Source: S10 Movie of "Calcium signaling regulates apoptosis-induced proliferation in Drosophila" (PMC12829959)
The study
The authors co-express the pro-apoptotic gene hid and the effector-caspase inhibitor p35 under ey-Gal4 (ey>hid,p35, "EHP") in larval eye-antennal imaginal discs. This makes "undead" cells, which start apoptosis but cannot complete it. The authors test whether calcium signalling has a role in this tissue, and which channels might be involved.

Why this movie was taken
It shows an EHP disc also heterozygous for TrpA1ins, a null allele of the TRP-family channel TrpA1; the comparison is an EHP disc with control Luciferase RNAi (S4 Movie). UAS-GCaMP6s reports cytosolic calcium (brighter when calcium rises) and is driven in the ey-Gal4 area, anterior to the morphogenetic furrow in the eye disc. The third-instar disc was dissected and imaged ex vivo in saline by confocal microscopy, one optical layer, 1 s per frame, 600 frames (10 min). Single panel. Colours appear to be an intensity scale (blue low, red high), but no key is given. No clock or scale bar.

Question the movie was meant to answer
How does cytosolic calcium behave over time, and where, in an undead disc with one mutant copy of TrpA1?

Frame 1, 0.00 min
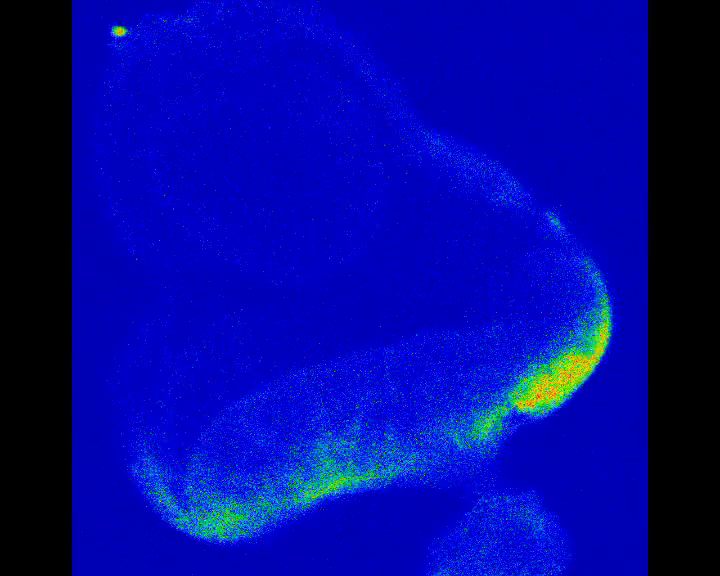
This is a living eye-antennal disc, an epithelial sac that will form the adult eye, antenna and head cuticle. Where ey-Gal4 is active, anterior to the morphogenetic furrow, cells express Hid, which frees the initiator caspase Dronc, and P35, which blocks the effector caspases that would finish the death. From other work, such undead cells stay alive and signal: Dronc promotes Duox-dependent ROS production, blood cells are recruited, JNK is activated, and mitogens drive neighbours to overgrow. TrpA1 is a cation channel that ROS can open in other settings, so it could plausibly let calcium into these cells. Here one copy is null, and the test is whether halving the gene dose changes calcium activity.

At the start, GCaMP6s signal is uneven. It is strongest in a compact lobe at one end of the disc, moderate in patches along the adjoining margin, and fades into the interior; much of the remaining tissue is near background, apart from one small, isolated bright spot at the far edge. The graded patches look like a regional baseline rather than single-cell flashes. One frame cannot separate high calcium from stronger reporter expression or thicker, folded epithelium, so only changes over time will show calcium signalling.

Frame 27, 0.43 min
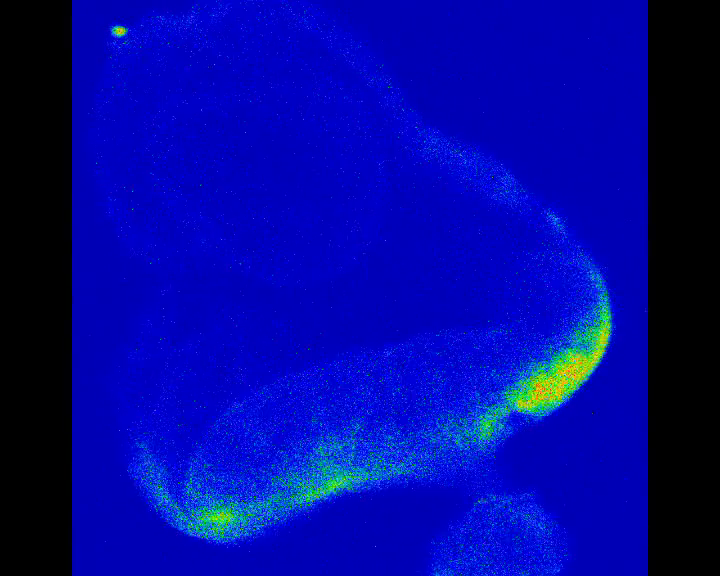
A small group of cells in the margin patch farthest from the bright lobe has just raised its cytosolic calcium, the first local change in this disc. For about 20 s GCaMP6s there stayed at its diffuse baseline; then, within roughly the last 4 s, a compact focus brightened inside the patch. The outline of the tissue and the neighbouring patches held steady, so drift or refocusing is an unlikely cause, as is reporter synthesis, which takes far longer.

A rise this quick fits calcium entering the cytosol through channels, either from the ER through IP3 receptors or across the plasma membrane. GCaMP6s cannot tell these apart, and the remaining TrpA1 copy may still supply working channels. The focus probably spans several cells, which could be coupled by gap junctions, but whether it will spread is not yet visible.

The bright lobe and isolated spot barely changed, which supports a steady regional baseline there.

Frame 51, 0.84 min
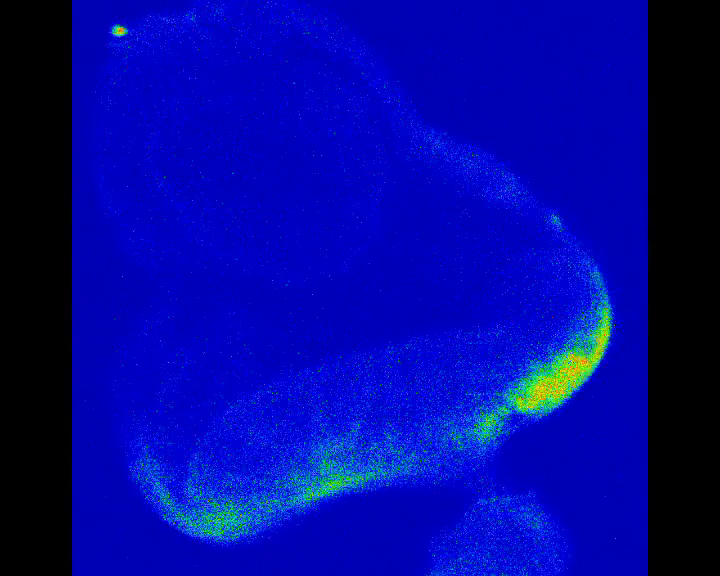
The small group of cells in the far margin patch has completed one calcium transient and returned to baseline. GCaMP6s kept rising there for another 8–12 s, peaked at about 0.57–0.64 min, then fell quickly and was back to a diffuse glow by 0.77–0.84 min, roughly 25 s from onset. Full recovery argues against a ruptured cell that had lost control of its calcium. More likely the channels closed and pumps returned calcium to the ER (SERCA) or expelled it (PMCA). GCaMP6s releases calcium slowly, so the real pulse was probably shorter.

The focus brightened and dimmed in place, and the adjacent patch and the bright lobe stayed steady, so no wave spread. In wing discs, weak PLC/IP3 signalling gives such local spikes, while stronger signalling gives waves through gap junctions; the same may apply here. One TrpA1 copy, then, does not prevent calcium transients, but a single event cannot show whether they are rarer or smaller than in control undead discs.

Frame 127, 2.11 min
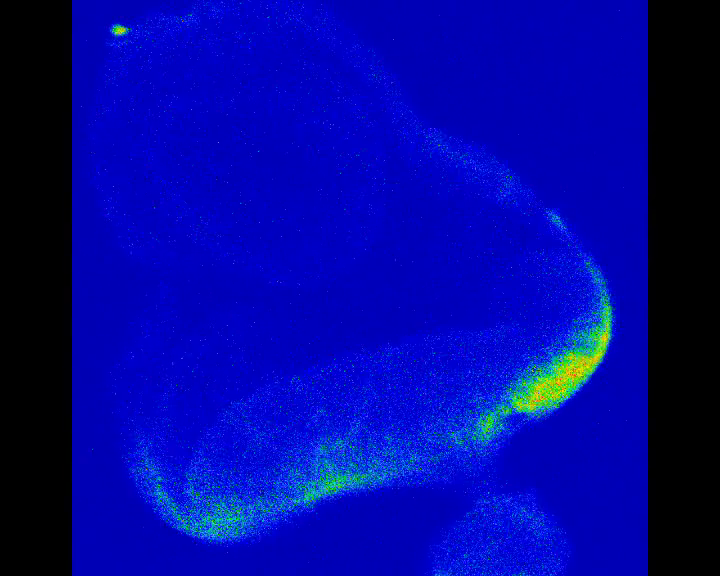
The disc has gone quiet: for about 75 s after the first transient, no group of cells shows another clear calcium rise. The far margin patch that fired, and its neighbour, keep a diffuse GCaMP6s glow that dims by roughly a tenth, with nothing above frame-to-frame flicker. A transient like the first would have stood out, and so would a spike of about 5 s of moderate size; only very small or very brief ones could be hidden in the noise.

So the first event did not start a regular fast oscillation or a delayed wave. The cells that fired may be refractory, with IP3 receptors inactivated or ER stores refilling, or the trigger may simply be occasional; the silence fits both. Undead signalling, if active here, is not producing continuous visible flashes in this optical layer.

The bright lobe changes least, fading by about 4%, so its signal is mostly a regional baseline, from either sustained calcium or more reporter. The slow dimming could be bleaching, tissue shift or falling calcium. Whether such quiet reflects the lost TrpA1 copy needs the control disc.

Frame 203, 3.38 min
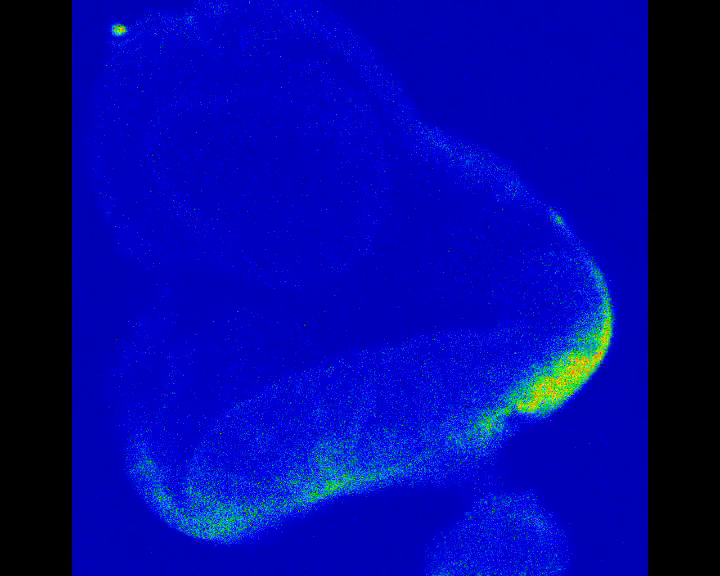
The disc becomes active again: at four places, small groups of cells, perhaps single cells, briefly raise cytosolic calcium. At about 2.2 min GCaMP6s rises 1.8-fold for about 5 s in a small focus between the far and middle margin patches. From 2.3 to 2.6 min a focus just inside the far patch, beside the group that fired first, rises about 2-fold for some 15 s. At 3.16 min a spot at the inner edge of the bright lobe rises about 2-fold, and 3 s later one at the outer edge of the far patch rises 1.7-fold, each for about 5 s. All return to the local glow without sending out a front, and the tissue does not move with them, so focus drift is unlikely.

These foci are much smaller than the first, and most are shorter, which fits calcium release confined to a cell or its nearest neighbours, with too little IP3 or too weak coupling to recruit more. The spots at 3.16 and 3.21 min lie at opposite ends of the signal-bearing margin, so their near coincidence is probably chance. In wing discs, local spikes of this kind occur without added fly extract, whereas waves depend on it (PMC5317010). Halving TrpA1 therefore leaves cells able to spike; whether they do so less often needs the control disc.

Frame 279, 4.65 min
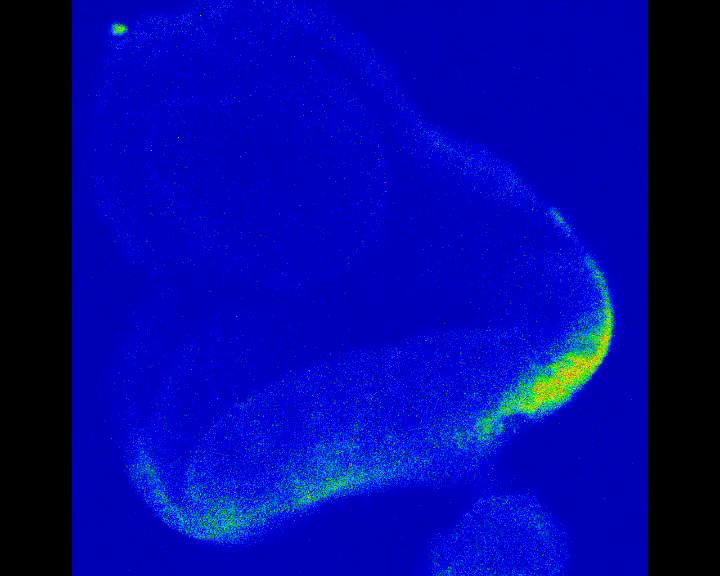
Cells along the margin keep spiking, and the bright lobe now fires too. At 3.53 min the small focus between the far and middle patches, active at about 2.2 min, spikes again for about 4 s, and around 3.6 min the focus just inside the far patch shows a weaker return. The same cells can thus release calcium again after about 80 s, so their stores refill and their channels recover within that time.

From about 4.15 to 4.65 min a group of cells at the inner edge of the lobe raises calcium: GCaMP6s climbs about 1.6-fold there and less in the adjoining lobe, stays up for roughly 20-30 s, and falls back. The lobe's outline holds still, so this is a calcium rise rather than a focus change, and it stays within part of the lobe. As it fades, a second small focus, where the lobe tapers toward the margin patches, is peaking at 4.65 min. It lies some distance from the first with no front between them, so a shared trigger or chance is as likely as spread.

A 4 s flash at 3.43 min is in the separate piece of tissue beside the disc and is not counted. The long lobe event suggests sustained channel opening, or several cells firing in turn; GCaMP6s alone cannot tell these apart.

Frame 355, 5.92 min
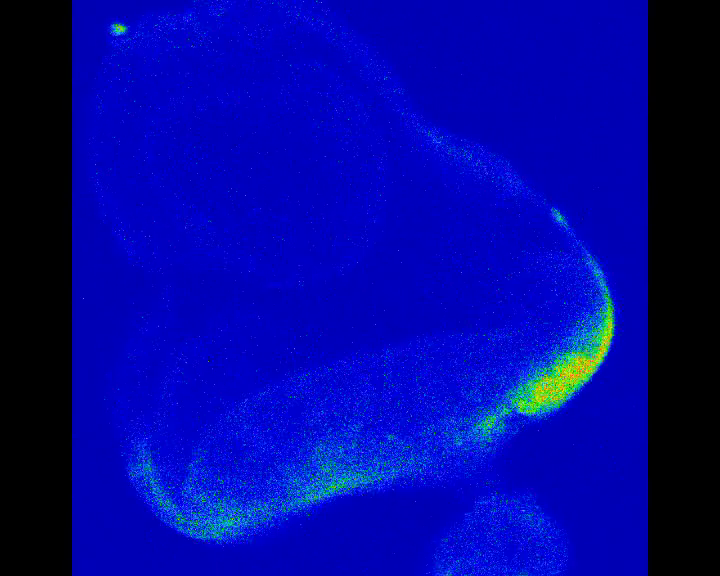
The outer edge of the far margin patch fires again, and more strongly: at about 5.3-5.5 min GCaMP6s there rises about 2.2-fold over its local baseline for some 9 s, then falls back. This is the same place that spiked weakly at 3.21 min, just over two minutes earlier, and its bright area is now slightly larger. A fainter rise a short way along the same edge comes a few seconds earlier and is close to noise, so I do not read it as the start of a wave.

Repetition at one place after about two minutes points to cells that are more excitable or more often stimulated than their neighbours. In wing discs, modelling calls such cells initiators, with higher phospholipase C activity, while standby neighbours fail to join unless stimulation is stronger (PMC8601605). The same may apply here, and so might locally high ROS acting on the remaining TrpA1; the movie reports neither.

The focus at the tapering end of the lobe, which peaked at 4.65 min, has recovered within about 10 s, and the lobe has settled back to its regional glow. The rest of the disc shows no other clear rise.

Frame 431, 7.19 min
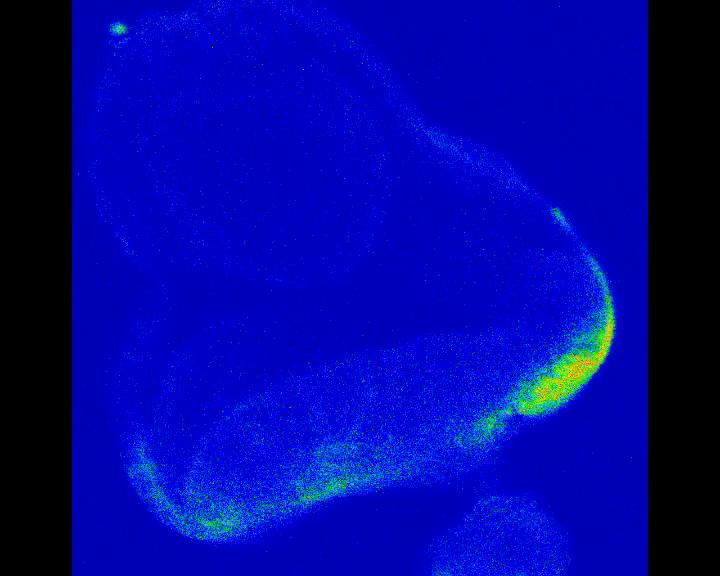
The disc is quieter here, with one clear event: at about 6.9 min a small focus at the inner edge of the bright lobe raises GCaMP6s about 2-fold over its dim local baseline for some 9 s. It lies at, or right beside, the place that spiked at 3.16 min, so the cells there can fire again after nearly four minutes. The lobe next to it does not follow, and no front leaves it.

The margin patches show no clear transient over most of this interval, only their slowly dimming glow. Across the disc the events so far are scattered in time and cluster at a few places, which fits a trigger that comes and goes rather than a tissue-wide rhythm.

Besides reduced TrpA1, the saline itself may set this pattern: in wing discs ex vivo, waves depend on added fly extract, spikes persist in culture medium, and plain PBS gave no visible activity (PMC5317010). A disc taken out of haemolymph probably loses such ligands. The control disc, if imaged in the same saline, would show how much activity undead tissue keeps under these conditions.

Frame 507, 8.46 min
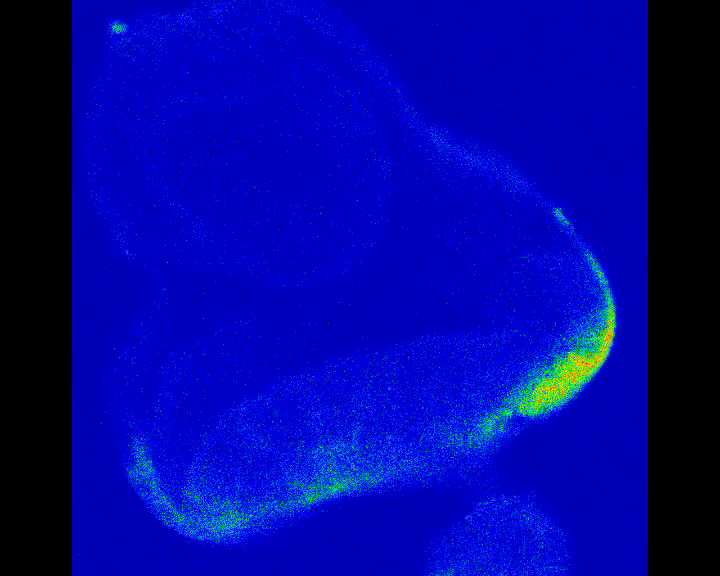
Calcium spikes return to the far margin patch: a small focus near its outer edge rises about 1.6-fold at 7.2 min for some 8 s, and the same focus fires again at about 8.05 min, 50 s later. A few seconds before the second spike, at about 7.95 min, a small spot on the thin margin beyond the bright lobe rises about 1.5-fold for some 8 s. The two are at opposite ends of the signal-bearing margin, so nothing visible links them.

The repeat after 50 s is the shortest interval seen so far at one place. Cells here therefore clear calcium and become ready again in under a minute, so a refractory period cannot explain the longer silences; more likely, the trigger reaches threshold only now and then. The focus also lies close to, but not on, the spot that fired at 5.35 min, so activity in this patch involves several small groups.

Each event recovers fully, with no sign of the sustained calcium overload expected in dying tissue. That fits undead cells held alive by P35, although the movie does not show which cells are undead. One optical layer could also miss transients elsewhere in the folded epithelium.

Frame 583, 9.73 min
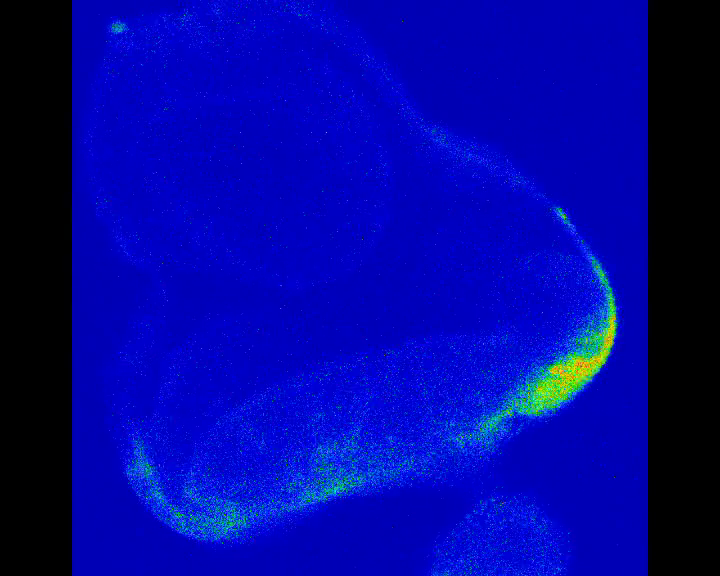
The focus near the outer edge of the far margin patch spikes once more, at about 9.1 min, with GCaMP6s up about 1.5-fold for several seconds. It lies at or beside the place that fired at 7.2 and 8.05 min, so this small group is the most often active in the disc, at irregular intervals of roughly 50-60 s. Fainter flickers elsewhere in the same patch and on the thin edge beyond the lobe are too weak to count, and at the very end of the interval the inner edge of the lobe is starting to brighten. No event spreads.

If this pattern of small, separate spikes reflects the missing TrpA1 copy, one explanation is a weakened loop. Duox has calcium-binding EF hands, and at embryonic wounds these are needed for calcium to raise hydrogen peroxide (PMC3629559). Calcium entering through a ROS-opened TrpA1 could therefore promote more ROS, and halving the channel might leave most stimuli below threshold. That is a guess, because ROS is not measured here. Overgrowth also develops over many hours, so brief spikes or a raised steady calcium level could both matter. The lobe cannot settle the latter without a calcium-insensitive reference, and a TrpA1 effect needs several discs compared with controls.

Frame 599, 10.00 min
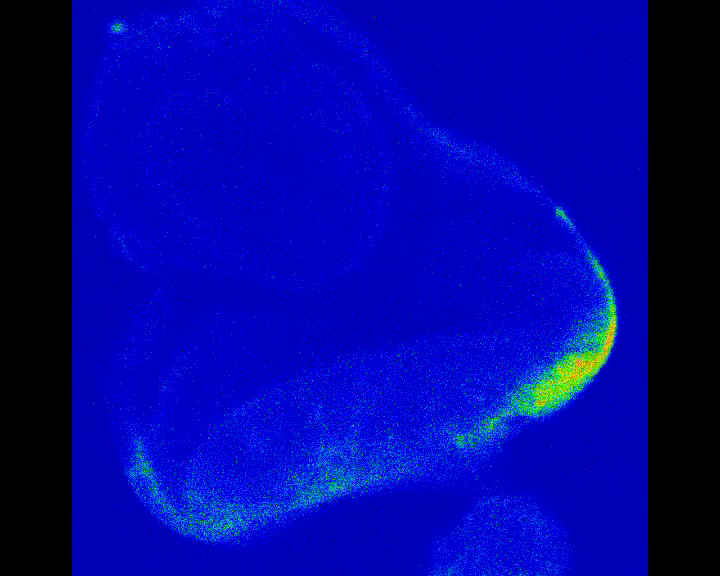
The disc ends the recording active: the inner edge of the bright lobe has just completed a calcium transient, and a second site is still raised. At the lobe's inner edge GCaMP6s doubled over its local baseline, peaked at about 9.8 min and was falling within 10 s, with a weak rise in the lobe beside it. This is about where the long lobe event of 4.15-4.65 min began, so these cells have fired twice, more than five minutes apart. In the margin tissue just beyond the lobe's tapering end, signal has been climbing over the last 15 s to about 1.5-fold and has not clearly recovered. The outlines of the lobe and tissue stay in place, so calcium release or entry explains both better than a focus change.

The second site follows the first by some seconds, but the tissue between them does not brighten in turn, so no wave is seen.

The final picture is therefore of small, local, mostly brief transients that recur at a few places along the margin, without a wave. Cells here can still raise and clear calcium; what limits them is probably the trigger or how far it spreads. Fewer TrpA1 channels would fit that, but so would loss of haemolymph ligands or ordinary variation between discs.

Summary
In this eye-antennal disc, ey-Gal4 drives Hid, P35 and GCaMP6s. From other work, undead cells survive with active Dronc and send ROS, JNK and mitogen signals that drive overgrowth (PMC7371875). Calcium could enter through ROS-opened TrpA1 or leave the ER through IP3 receptors; pumps then clear it. At 0.00 min, GCaMP6s formed a regional pattern: a bright lobe, weaker margin patches and dim interior tissue. At 0.35-0.8 min a group of cells in the far margin patch gave the largest transient. After a quiet stretch to about 2.15 min, small transients, mostly 4-15 s long, recurred along the margin: four by 3.38 min, three by 4.65 min including a 20-30 s rise in part of the lobe, then one to three in each later interval, with two at the end. None started a wave.

Under these events the regional glow faded: over ten minutes by about 45% in the margin patches and 14% in the lobe, while a fold beside the far patch and the thin edge beyond the lobe brightened slightly. Bleaching with slow tissue shift fits this best; falling calcium is not excluded.

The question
In this plane, cytosolic calcium shows about 16 clear local transients in ten minutes, in the far patch, between the patches, in the lobe and around its edges. They rise about 1.5- to 2.5-fold, nearly all recover, several places fire two or three times (0.43, 3.21, 5.35, 8.05 and 9.82 min are examples), and the antennal part stays near background. The movie answers where and when calcium rises, but not absolute levels.

Counted in the same way with a stricter cut-off, this disc had 12 transients, the S4 control undead disc 75, the S3 undead disc 68, the TrpA1 RNAi disc (S7) 3 and the driver-only disc (S1) 11. Per area of reporter-bearing tissue, S4 still had nearly three times as many as this disc. That agrees with TrpA1 supporting calcium activity in undead tissue, but it is one disc each, and discs differ in size, brightness and plane, so it does not prove it.

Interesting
1. A few places fire repeatedly: the outer far patch at 7.2, 8.05 and 9.1 min, its outermost edge at 3.21 and 5.35 min, and the lobe's inner edge at about 4.4 and 9.8 min. They may be initiator cells with more phospholipase C activity, as modelled for wing discs (PMC8601605), or cells with more local ROS. The repetition is clear; the cause is a guess. Test by imaging a ROS sensor with a red calcium reporter, and by knocking down IP3R or TrpA1 in many discs.

2. Transients stay local, and even the largest stayed within one small group. Gap-junction coupling or IP3 may be too weak to spread them, or ligands may be lost in saline: in wing discs, waves needed fly extract (PMC5317010). Test by adding fly extract and by knocking down Inx2.

3. The isolated spot at the edge of the disc's antennal end loses about half its signal by 10.00 min, faster than the lobe and in place. It could be a damaged cell losing reporter, a cell slowly clearing calcium, or one leaving focus. The fading is clear; the cause is not. Test with z-stacks, a calcium-insensitive red protein and a death dye.

